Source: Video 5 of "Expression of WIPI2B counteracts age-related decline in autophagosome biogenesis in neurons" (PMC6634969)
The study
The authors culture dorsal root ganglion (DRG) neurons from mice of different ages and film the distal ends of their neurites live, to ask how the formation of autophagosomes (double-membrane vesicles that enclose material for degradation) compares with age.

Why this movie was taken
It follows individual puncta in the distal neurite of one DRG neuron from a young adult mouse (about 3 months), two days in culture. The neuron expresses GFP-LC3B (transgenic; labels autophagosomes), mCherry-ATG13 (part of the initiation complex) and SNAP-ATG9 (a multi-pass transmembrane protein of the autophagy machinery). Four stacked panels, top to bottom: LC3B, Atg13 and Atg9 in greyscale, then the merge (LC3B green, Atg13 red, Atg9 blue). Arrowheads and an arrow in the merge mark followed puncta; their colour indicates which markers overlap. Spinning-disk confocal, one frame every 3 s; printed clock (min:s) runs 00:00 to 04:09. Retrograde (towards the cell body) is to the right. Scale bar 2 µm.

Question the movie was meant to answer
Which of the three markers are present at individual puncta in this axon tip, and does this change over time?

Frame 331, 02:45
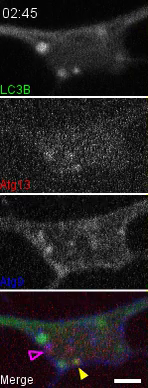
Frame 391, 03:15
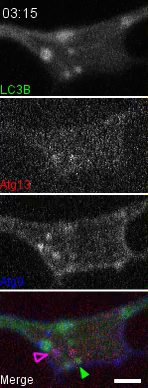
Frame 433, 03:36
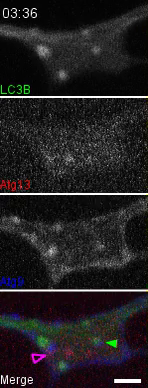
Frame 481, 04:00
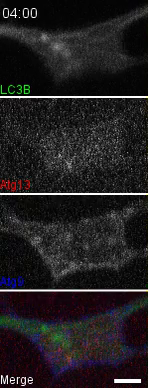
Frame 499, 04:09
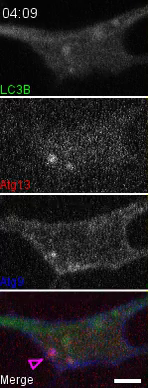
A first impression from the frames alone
ATG9 joins the LC3B punctum after ATG13 has gone, shortly before its retrograde run. Frames: the followed LC3B punctum has no ATG13 above background from about 03:15. ATG9 appears beside it at 03:36, overlaps it at 03:39, and is no longer distinct by 03:48; the punctum then runs into the upper branch. Established: ATG9 vesicles are expected early, as seeds and scramblase donors. Inference: this order is the reverse of simple early seeding. It could be brief docking for late lipid supply or retrieval, co-transport of separate vesicles, or passing contact. Its timing just before the run could be a coincidence.

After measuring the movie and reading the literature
ATG9 briefly accompanies one young autophagosome before departure
In one of three newly forming autophagosomes that could be followed, a spot of the membrane protein ATG9 stayed with it for about 9 seconds after its start-up protein ATG13 had left and just before it moved off, but many other autophagosomes in the same nerve-cell tip also carry ATG9, so this may be ordinary maturation or chance contact.

What could not be tested comes first. Nothing here marks late endosomes or closure, the channels were taken in turn every 3 s, and only three productive events with ATG9 could be followed. Sustained late ATG9 was seen in one of the three.

In that event the LC3B punctum loses ATG13 by 03:18. From 03:36 to 03:45 an ATG9 spot lies near it, strength 32, 38, 45, 37, and the distance goes from 0.42 to 0.06 and then 0.13 um. The two move together and both stretch at 03:42. LC3B of equal brightness had no ATG9 seconds earlier, so bleed-through is unlikely, and intensities show no focus jump.

Several measurements limit this. ATG9 centred on the punctum is significant only at 03:42 and 03:45. Single-frame rises occur at 02:06 and 02:39, while ATG13 is still there, and the nearby spot at 02:54 is as strong as that at 03:36. Only 03:39-03:45 exceed all 45 earlier frames. Displaced tracks match the event in about 0.1-10% of placements, depending on the test. The loss at 03:48 coincides with a streaked LC3B image and a run of about 0.75 um/s, so ATG9 may have been blurred or hidden by the membrane.

The likely biology, by inference, is ordinary. In this tip about half of the brighter ATG13-low LC3B detections have ATG9 within 0.38 um, against 13% of random positions. In RPE-1 cells ATG9A is on 54.5% of LC3- and LAMP1-positive structures, and axonal autophagosomes are reported to depart on fusing with late endosomes. Contact with an ATG9-bearing membrane during maturation fits; passing co-travel fits nearly as well. Late lipid supply and retrieval are untested. Early seeding is not contradicted.

Video 3 shows no ATG9 gain after ATG5 loss to 02:39, with no positive control and no departure. Videos 4 and 7 show stalled events only.

The authors marked the event: their arrow turns cyan at 03:39-03:45. The text read calls such association insignificant or transient, Figure 4D gives about 2% in young neurons, and Figure 3 supplement 1 skips the interval. Beyond the source and the SNX4 paper, what is left as new is the timing in a single event.

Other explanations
1. Passing contact or co-travel of separate carriers, about 35%. For: 9 s duration, initial offset, ATG9 spots within 5 px at 13% of random positions, displaced tracks matching the mean in 9-10%, no repeat. Against: convergence to 0.06 um, shared movement, only 1% matches in the right half.
2. Functional late ATG9 delivery for lipid supply, or retrieval at closure, about 8%. For: published ATG9A retrieval with brief Dnm2 spots between ATG9A and LC3. Against: LC3B does not grow; no closure marker; Video 3 shows none.
3. Identity swap to a different LC3B+ATG9+ body at 03:36, about 10%. For: 14 px step, and ATG9+ LC3B bodies are common here. Against: only nearby candidate, LC3B contrast continuous (48 to 45), authors follow the same object.
4. Bleed-through, focus or display artefact, about 2%. Against: equal LC3B without ATG9 seconds earlier; stable intensities.

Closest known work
Nearest: PMC6634969 (source, opened): the same event marked by cyan arrows and transient ATG9 association suggested; late timing not described.
PMC7888711 (SNX4, opened): ATG9A on 54.5% of LC3+LAMP1+ autolysosomes; same = ATG9 on mature LC3 structures; differs = RPE-1, immunostaining, no order against ATG13 or transport.
PMC13714872 (Dynamin-2, opened): ATG9A retrieval from phagophores and autophagosomes with brief live contacts; differs = not axons, 20 s windows, no link to departure.
PMC4728360 (Drosophila, opened): Atg9 puncta beside Atg8, Rab11 and Lamp1 compartments; differs = still images, no order.
PMC5235353 (opened): retrograde transport starts on late-endosome fusion, citing Cheng 2015; differs = no ATG9 in the passages returned.
PMC6999640 (AP-4, opened) and PMC13419745 (KIF1A preprint, opened): axonal ATG9 needed for autophagosome formation; no late ATG9 arrival in the passages read.
Orsi 2012 and Koyama-Honda 2013 (cited for transient ATG9) not opened.
Left as new: only the timing in one event, ATG9 brightest after ATG13 loss and just before the run.

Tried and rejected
A fixed aperture centred on LC3B did not detect ATG9 at 03:36-03:39 because it is offset; a 5 px maximum was then used, a choice made after seeing the data. Channel lag: cross-correlation of LC3B with ATG9 was weak (0.27, best shift about 3 px) and gave no reliable lag; the stalled ATG13/ATG9 spot is offset about 1.4 px. ATG9 along the forward path at 03:48-03:54 gave only peaks near the membrane or upper edge, so loss versus concealment is undecided. Second event and Video 3: no sustained gain. My first draft said no earlier ATG9 spot was of comparable strength; a check contradicts that (34 at 02:54) and it is corrected here.

